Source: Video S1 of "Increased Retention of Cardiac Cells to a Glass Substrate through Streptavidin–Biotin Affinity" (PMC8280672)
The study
The authors attach biotin to the surface proteins of cardiac cells (NHS-biotin), let the cells settle on epoxy-treated glass carrying streptavidin, and test cell retention, viability and function when the solution over the cells is changed quickly.

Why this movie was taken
It shows freshly isolated adult mouse ventricular cardiomyocytes, biotinylated and incubated on streptavidin-coated cover glass (20 min is the paper's standard time), while a stream of PBS is pipetted onto them (in the paper's rinse test, 500 µl in about 1 s). It is a single panel of what appears to be label-free transmitted light on an inverted microscope; no fluorescent marker is described. The moment the PBS arrives, the frame interval and the real duration are not stated. The red bar is labelled 100 px; no micrometre scale is given. The supplementary caption mentions a change in concentration, but the main text describes PBS.

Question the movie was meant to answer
How do biotinylated cardiomyocytes on a streptavidin surface behave, in position and in shape, before, during and after fluid is pipetted over them?

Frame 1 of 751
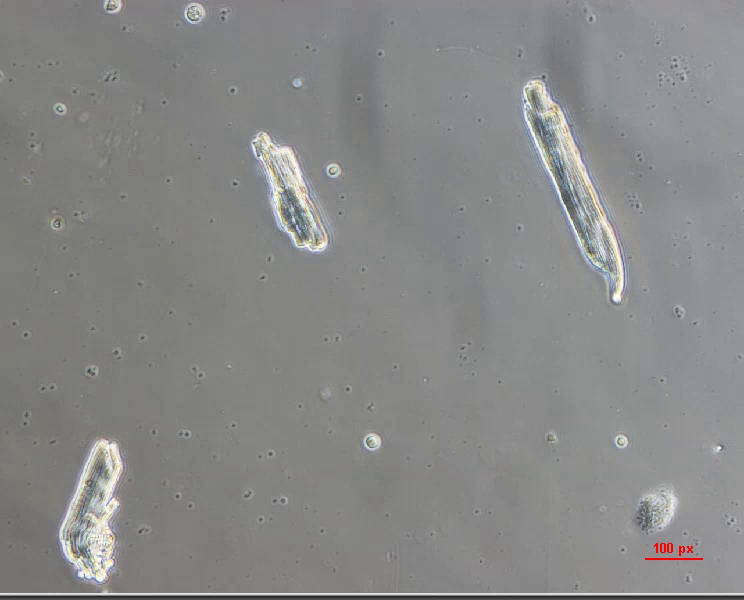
Adult ventricular cardiomyocytes, freed from the heart wall, lie on glass that should hold them through their own surface proteins. NHS-biotin reacts with exposed amines on those proteins, and streptavidin on the glass binds the biotin almost irreversibly, so many small tethers could replace the matrix contacts cut during isolation. Inside each myocyte, parallel myofibrils shorten when cytosolic calcium rises. A resting cell with an intact membrane keeps calcium low and stays rod-shaped, whereas calcium overload typically drives it into irreversible hypercontracture. The PBS stream will therefore test two things: whether the tethers resist drag, and whether the cell tolerates the force and the solution change without contracting or rupturing.

Three myocytes are now elongated, with lengthwise striations that fit aligned myofibrils. Their stepped ends probably mark former intercalated-disc junctions with neighbours. The longest looks best preserved, though one end narrows to a bent tail; the one farthest from it has a disordered, knobbly end, suggesting local injury or contracture. A separate oval, granular, low-contrast cell is probably a dead or hypercontracted myocyte. The small round bodies may be blood cells, other non-myocytes or debris. A single frame cannot distinguish tethered cells from merely settled ones, or show whether any are beating.

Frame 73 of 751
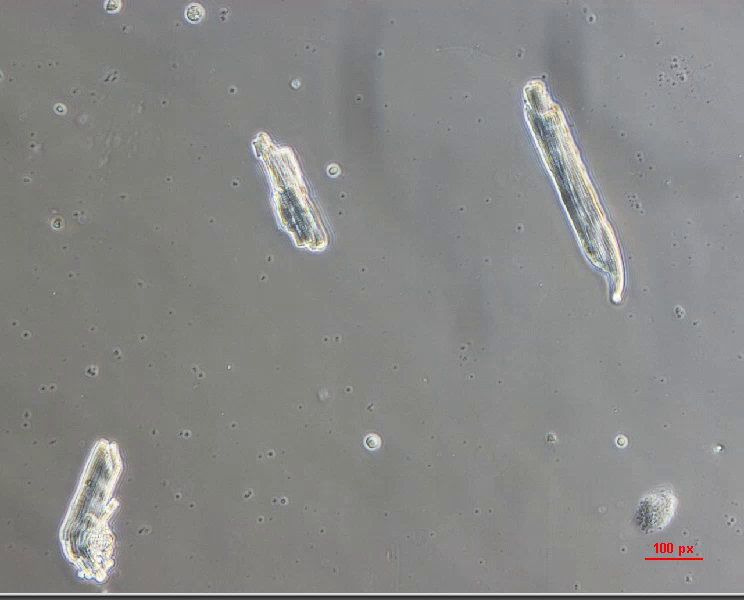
The myocytes stay quiescent and in place, so this stretch serves as a baseline with no sign yet of the PBS stream. All three elongated cells keep their outline, length and lengthwise striations, and the longest keeps its bent tail. None shows a sustained shortening, which fits relaxed myofibrils, although a brief twitch between the compared frames could be missed. The knobbly end of the injured cell has not spread along it, so any local contracture there appears stable for now.

A few of the smallest bodies shift by a fraction of their spacing, in differing directions, while most hold still. That is probably thermal jostling of loose or weakly held particles rather than a common current. The myocytes' stillness is therefore not yet evidence of tethering: without appreciable drag, large cells that had merely settled would stay put too.

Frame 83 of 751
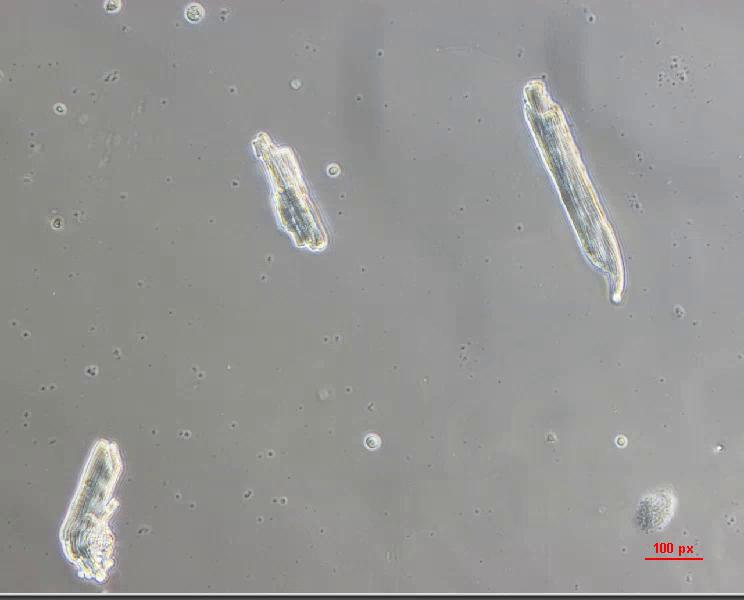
The myocytes remain at rest and in place, with no sign that the stream has reached them. The longest cell keeps its length, stepped end and bent tail throughout, and neither of the other two elongated cells shortens, shifts or rounds up, so their myofibrils are probably still relaxed. The injured cell's knobbly end has not advanced into its striated part, and the granular oval cell is also unchanged. The background lightens slightly across the field, cell-free areas included, so this is an illumination or compression change rather than a change in the cells.

The small round bodies hold their positions too. Unless they are themselves stuck to the glass, they should move more readily than the myocytes, so their stillness suggests little flow near the surface. The tethers have therefore not yet been visibly challenged, and this interval only extends the baseline.

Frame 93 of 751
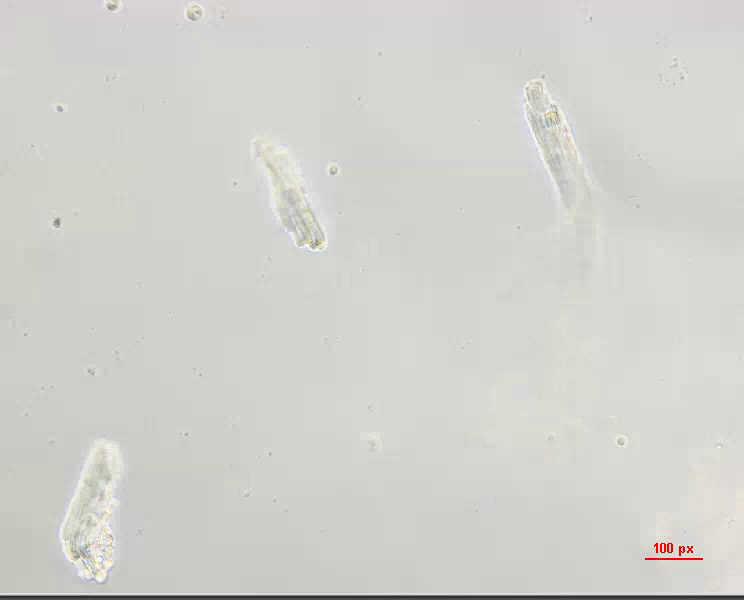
The PBS stream has probably now reached the myocytes, and the longest one seems held by one end while drag works on the other. Its stepped end and neighbouring striated part stay sharp and in place. The far half, with the bent tail, blurs abruptly, then leaves a faint streak at a new angle, as if lifted off the glass and swinging. That suggests patchy tethering, with few or no bonds under the tail half, though video compression could smear a fast movement or leave a ghost of the old outline.

The other two elongated myocytes keep their positions and approximate lengths, so there is no sign of hypercontracture. Each has one softened end, perhaps slightly raised. The granular oval cell is lost from view where the glare is strongest, so whether it was displaced, detached or merely hidden cannot be told yet. Several small round bodies stay put, so they too resist the flow. The sudden field-wide brightening and contrast loss probably reflect a disturbed liquid surface, so faded striations do not indicate myofibril damage.

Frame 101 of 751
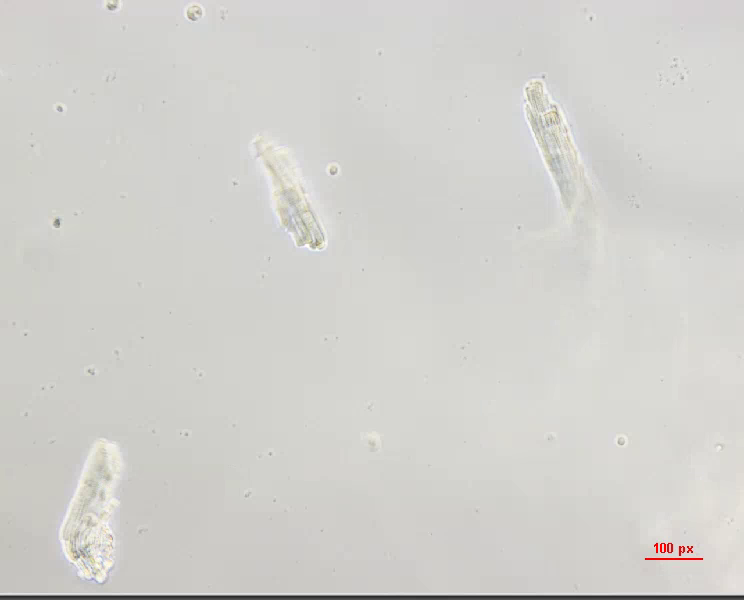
The two shorter myocytes and the sharp half of the longest stay anchored and show no net shortening, so the disturbance has not triggered hypercontracture. Their lengthwise striations become clearer again, including those beside the injured cell's knobbly end. This supports reading the earlier fading as optical or compression-related rather than myofibril damage. The upper ends of the two shorter cells remain soft, perhaps slightly raised above the focal plane.

The longest cell's tail half does not come back into focus. Beyond the sharp, striated part only faint wisps remain, one roughly along the old axis and one to the side. That half is probably held off the glass and swung by the flow, though it could be partly torn away. The wisps barely shift, but the video appears to repeat one camera picture through this stretch, filling in detail, so their stillness does not argue against swinging. The granular oval cell is still hidden where the glare lingers, which leaves its fate open. Neighbouring small bodies hold their places, so continuing flow at the glass cannot be judged from them.

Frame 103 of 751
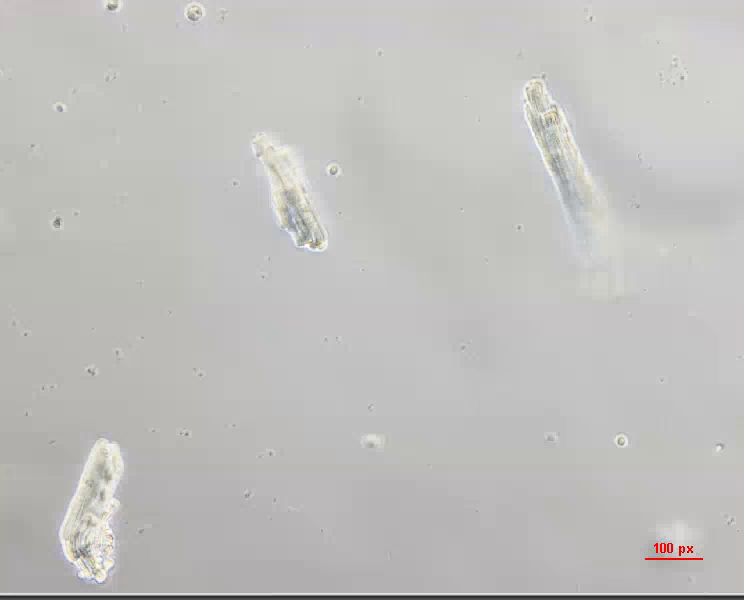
The longest myocyte probably still has its far half, swinging back into line with the anchored part. A broad, blurred extension now continues from the sharp striated region along roughly the old axis, and the sideways wisp has gone. This weakens the idea that the half was torn away, though coarse compression blocks there could include some ghosting. If drag is easing, the stiffness of the aligned myofibrils and microtubules could straighten the free part. Its tip remains out of focus, so it is probably still above the glass and not re-tethered.

The two shorter myocytes hold position and length, and their upper ends regain clearer edges, especially in the injured cell. Those ends may be settling, although the fading glare also restores contrast. None of the three shows hypercontracture. A pale, blurred body emerges where the glare lingered, near but not at the granular oval cell's old place. It may be that cell, displaced and out of focus but still in the field.

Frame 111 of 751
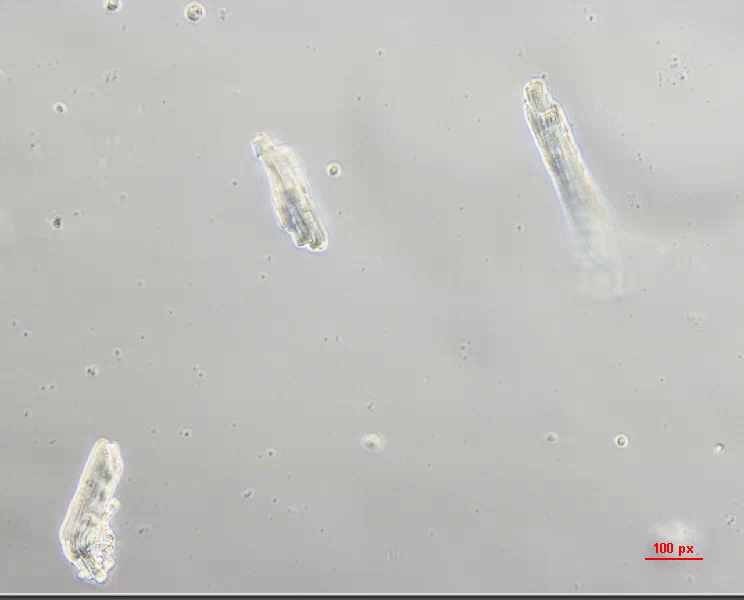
The longest myocyte stays anchored along its stepped half while the other half remains off the glass. That free half resolves into one continuous, pale body that broadens and blurs progressively toward its tip, which further weakens the idea that it was torn away. The broadening fits an end swinging through an arc while the camera gathers light, though a single raised, defocused end could look similar. Its unchanged angle does not mean it has stopped, because the video appears to hold one camera picture here and only recovers detail. A faint streak beside the tip may be part of the same swing or a compression ghost.

The two shorter myocytes keep their position and length, with clearer edges and striations. That sharpening too is mostly recovered video detail, so it does not show their upper ends settling. No myocyte is contracting into a rounded form. The pale body near the old site of the granular oval cell remains unresolved.

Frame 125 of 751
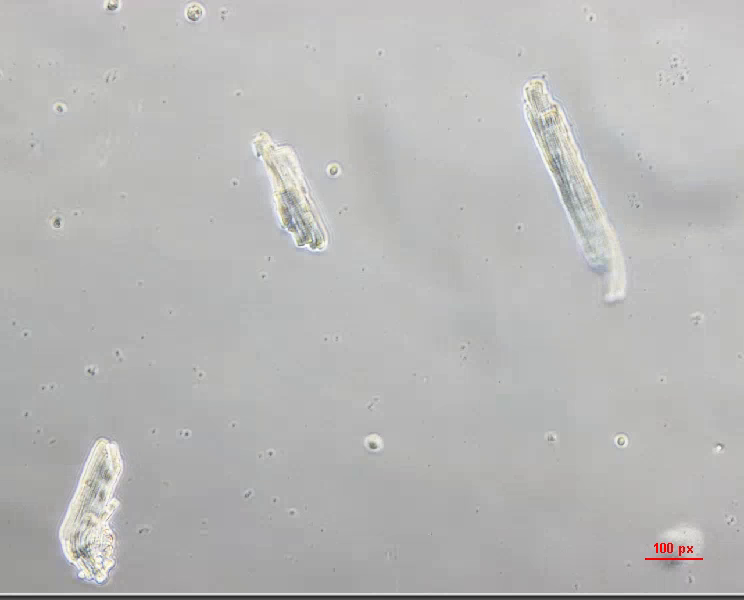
The longest myocyte is recovering its original form: its far half comes back toward the focal plane as flow probably eases. Striations now continue through that half to a blunt end, with the narrow bent tail beyond it, so the half was not torn away. Its broad part sharpens first. The tail appears double for a while, then becomes one broad, curved process. The two outlines are probably the limits of a swing that is dying down, though two strands coming together could look similar.

Elastic recoil of the myofibrils and cytoskeleton, together with gravity, could bring the free part down, although some of the sharpening is the video recovering detail. The tail is still soft, so the frames do not show it re-tethered. The stepped end has not moved, as expected for firm anchorage there.

The two shorter myocytes hold position and length, and no cell shows hypercontracture. The pale body is more distinct but still unidentified.

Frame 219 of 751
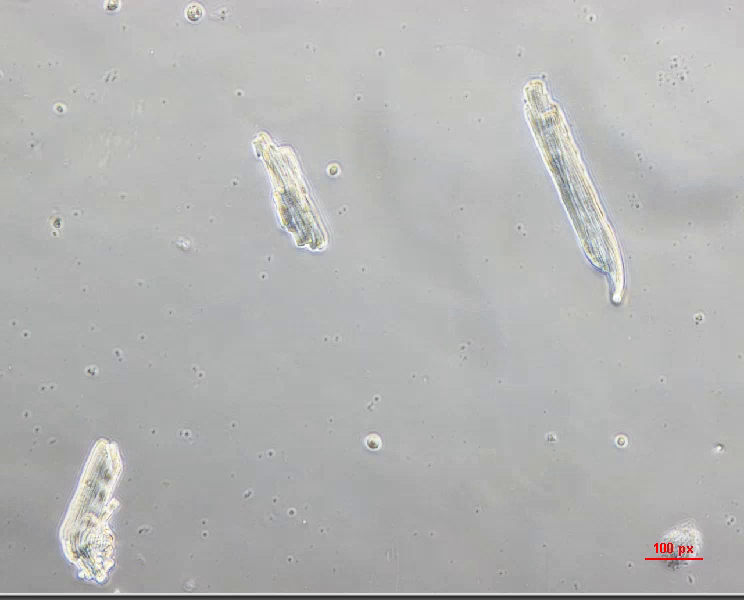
The longest myocyte has settled back into its resting form and stays there, so its far half was displaced by drag without lasting damage visible here. The blurred tail narrows early in the interval to one curved process with a bright tip, which then holds still. This favours two positions of one swinging tail over two strands as the cause of the earlier doubling. Striations run the length of the cell's body, and its length matches that before the stream, as expected if the membrane still keeps calcium low. Whether new biotin-streptavidin bonds now hold the tail, or it merely rests on the glass, cannot be told without another stream.

The pale body sharpens into the granular oval cell, now lying about its own length from where it first lay. The stream therefore shifted this cell although all three rods kept their place, so it was held weakly or not at all. A small two-lobed body comes into focus between the two shorter myocytes and creeps slightly, probably loose material sinking in now-quiet fluid. Those two myocytes keep their position, length and striations.

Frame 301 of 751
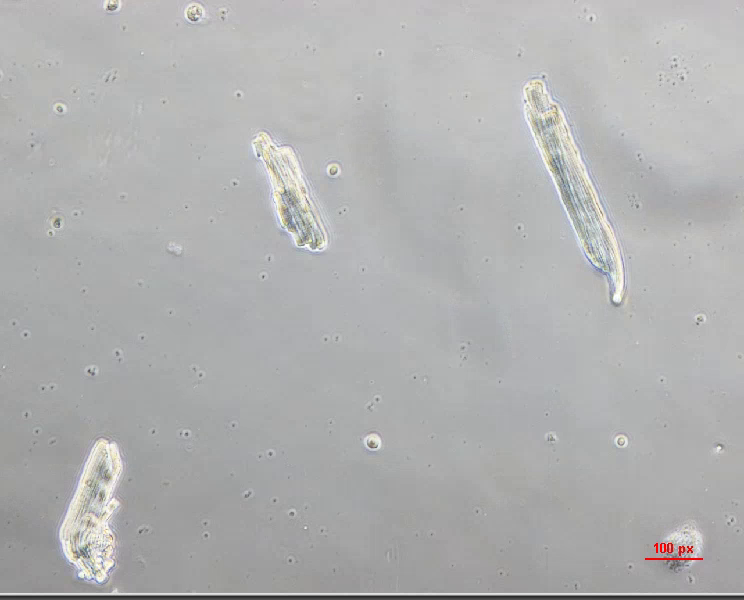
The myocytes remain at rest after the disturbance, with no delayed contracture across this interval. All three keep their outline, length and lengthwise striations, which fits myofibrils that are still relaxed and membranes still keeping calcium low, although striations alone cannot prove viability and brief twitches could be missed. The longest cell's tail holds its curve and bright tip, so its recovery appears complete, and the injured cell's knobbly end has not spread. The granular oval cell also stays in place.

One small pale body between the two shorter myocytes creeps slowly and steadily toward the injured cell's side of the field. It is probably loose debris carried by weak residual flow or convection, since most small bodies hold still and are probably stuck. Drag this gentle hardly challenges the tethers; the earlier disturbance remains the informative test.

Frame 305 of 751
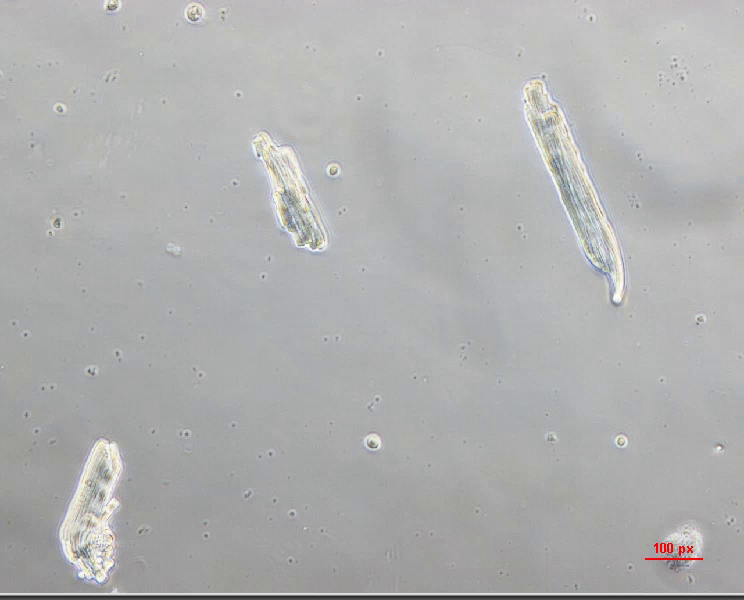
The myocytes did not visibly change over these few frames. All three keep their position, length and striations, and the longest cell's tail keeps its curve and bright tip, so there is still no sign of contracture or of renewed drag strong enough to lift the end that gave way before. The granular oval cell and the small bodies between the myocytes also hold their places. The slightly cleaner, differently shaded background is most likely a video refresh or a lighting change, not a cell response.

The pale body between the two shorter myocytes shifts only a little further in its earlier direction, consistent with the same weak drift continuing near the glass. The fluid is therefore probably almost quiet. This short rest adds nothing about tether strength, but it gives a clean reference for the cells' posture should another stream arrive.

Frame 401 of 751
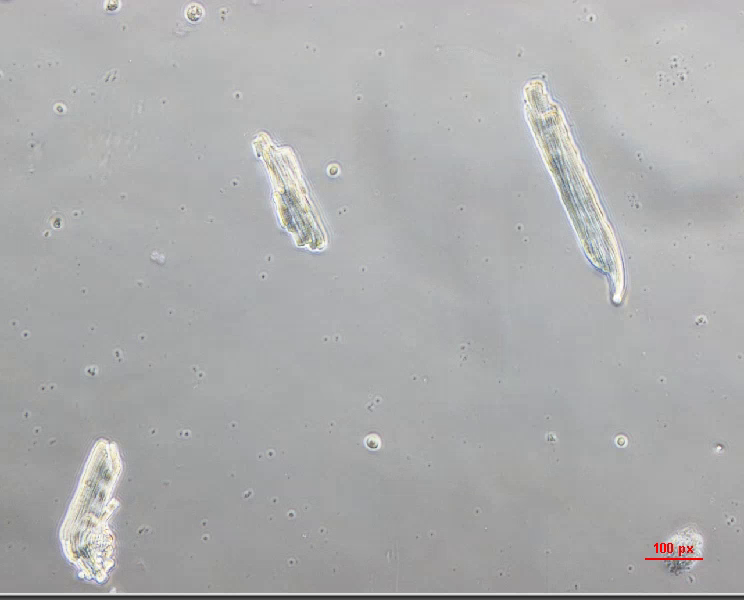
The myocytes stay at rest and in place, which lengthens the recovery period without delayed contracture. All three keep their outline, length and lengthwise striations, so their myofibrils are probably still relaxed. In other work on isolated myocytes, a cell losing calcium control through a leaky membrane typically shortens into a rounded form, and none does so here. The longest cell's once-lifted tail holds the same curve and bright tip, and the injured cell's knobbly end has not spread. The granular oval cell is also unchanged.

The loose pale body between the two shorter myocytes keeps creeping in its earlier direction, at a slow and fairly even pace, while nearly all other small bodies stay put. That steadiness favours a weak residual current or convection over random thermal jostling. Drag this weak could hardly shift even a settled cell, so the stillness again says nothing new about the tethers, including whether any now hold the tail.

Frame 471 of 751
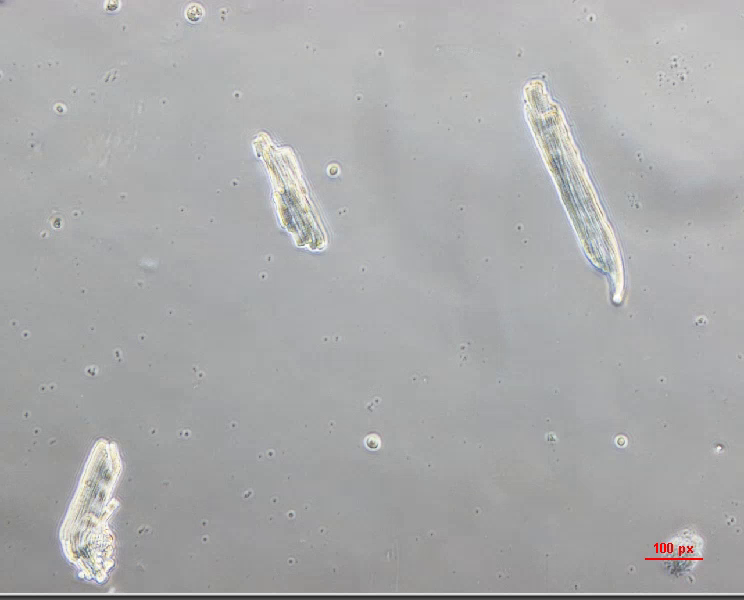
The myocytes remain quiescent and in place, with no second stream and no delayed contracture. All three keep their length, stepped ends and lengthwise striations, so their myofibrils are probably still relaxed, though brief twitches could be missed. The longest cell's tail, the part that yielded to drag, holds its curve and bright tip throughout. It is therefore stable at rest, but whether new tethers hold it is still unknown. The injured cell's knobbly end and the granular oval cell are also unchanged.

The loose pale body between the two shorter myocytes continues its slow creep toward the injured cell's side, now becoming fainter and less defined. It is probably leaving the focal plane or turning as it drifts, which would mean it is still suspended and has not sunk onto the glass, as I suggested when it first came into focus. Most of the other small bodies stay put, so this remains weak fluid motion that barely tests the myocytes' attachment.

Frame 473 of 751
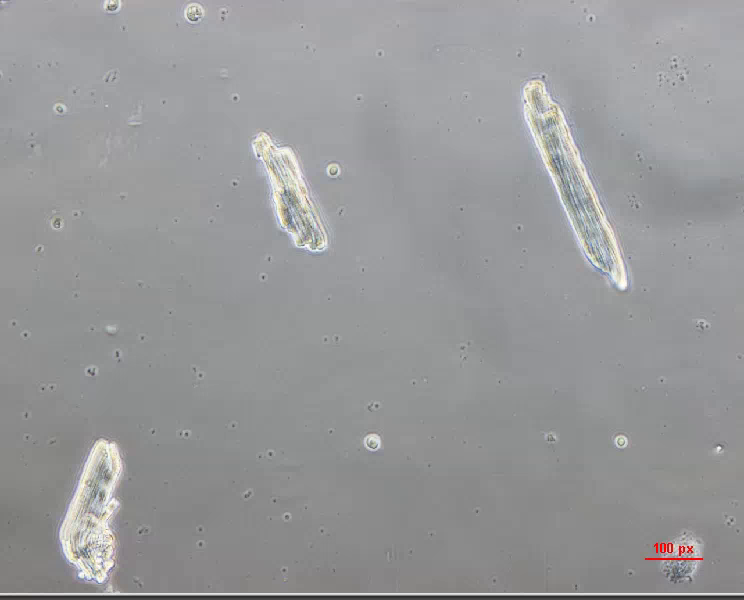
The longest myocyte's tail is no longer in its resting pose: the once-lifted end has become a shorter, blunter, straighter taper with a bright tip, and the cell is about a twentieth shorter. The striated body beside it has not moved and the stepped end stays put, so the change is confined to the tail and is not whole-cell contraction. The tail remains in focus, so a local contraction or retraction there is at least as likely as tilting up off the glass or folding. Either way, my note that the tail was stable at rest no longer holds, and it was probably never firmly re-tethered.

The new pose appears within one frame. A pale body, probably the same drifting one, appears well further along its earlier course, several other loose bodies jump too, and the background changes at once. That suggests a gap or splice in the recording, so the tail may have moved slowly during unseen time; a second stream beginning is the alternative. The two shorter myocytes and the granular oval cell stay in place, with no hypercontracture.

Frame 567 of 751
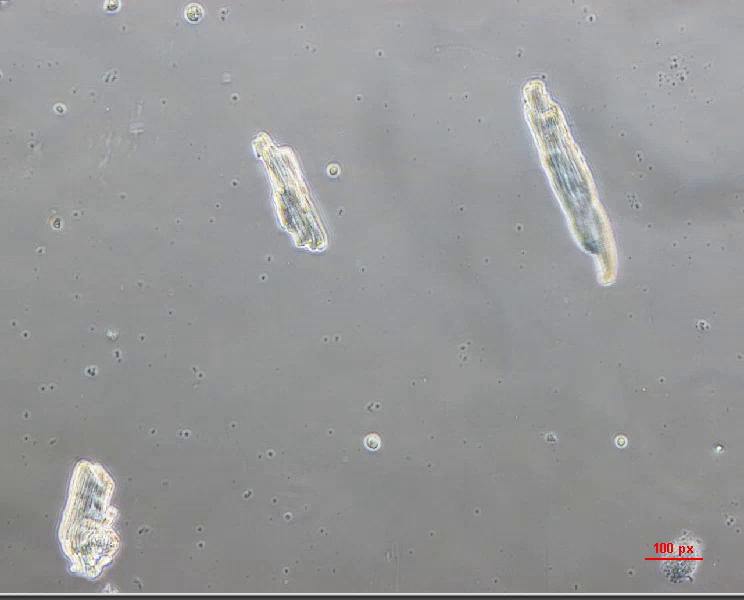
A contraction now travels along the longest myocyte, starting at its tail end. The far half first swells near the base of the tail, and the swollen band, about a fifth wider than the resting cell, then moves step by step toward the middle. Striated parts behind it have been drawn toward the stepped end, while parts ahead have not moved. This ordered shortening and thickening is hard to explain by drift of a loose end. A wave of calcium released from the sarcoplasmic reticulum is the likely cause, as such waves are known in isolated ventricular myocytes under modest calcium overload (PMC5852542), but calcium is not measured here. The tail also bends sideways as it is pulled, as an untethered end would.

The injured myocyte shortens late and more abruptly, by about a sixth, as its striated end pulls toward the knobbly end, blurs, and refocuses broader and blunter. The displacement falls off evenly along the cell, which favours real contraction over tilt. Calcium leak near the old injury is plausible, as is rigor from ATP loss; whether it will relax is not yet clear. The pale body barely advances and most small bodies stay put, arguing against a second stream. The middle myocyte and granular oval cell are unchanged.

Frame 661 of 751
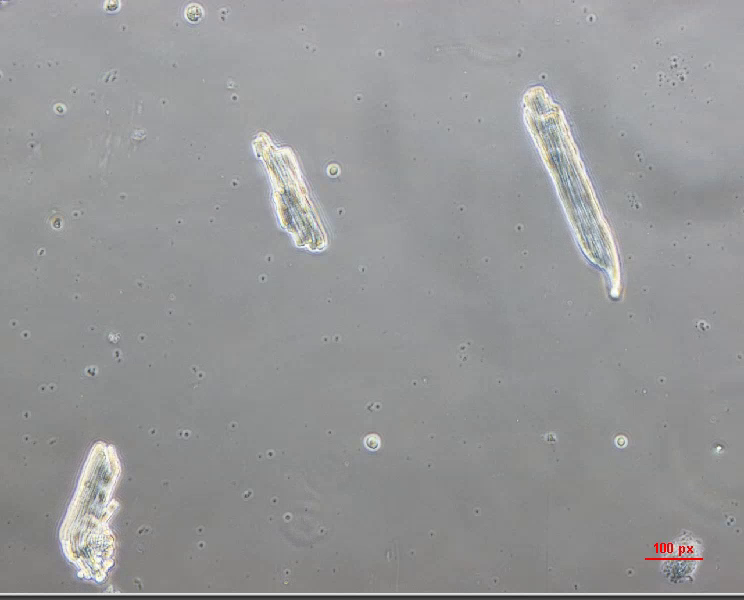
The longest myocyte's contraction travels on to its stepped end, then gives way to relaxation. The swollen band reaches that end around frames 600–630, where the terminal block of striated cytoplasm becomes about a quarter shorter and blunter, then partly lengthens again. The step beside it hardly moves, so the outermost tip was less firmly held than I thought. Meanwhile the far half straightens, and its tail thins and extends to a bright tip, close to its earlier resting pose. Contraction passing from one end to the other, with relaxation behind it, fits a calcium wave followed by reuptake into the sarcoplasmic reticulum. Calcium waves can cross a myocyte in one direction in other work (PMC9842683), but calcium is not measured here.

The injured myocyte lengthens again in several steps over about fifty frames, then slightly more, ending within a few percent of its resting length while its knobbly end stays roughly in place. This reversal argues against rigor or irreversible hypercontracture and favours a reversible contraction, probably also driven by calcium release. The middle myocyte, granular oval cell and most small bodies hold still, so flow is an unlikely cause in either cell.

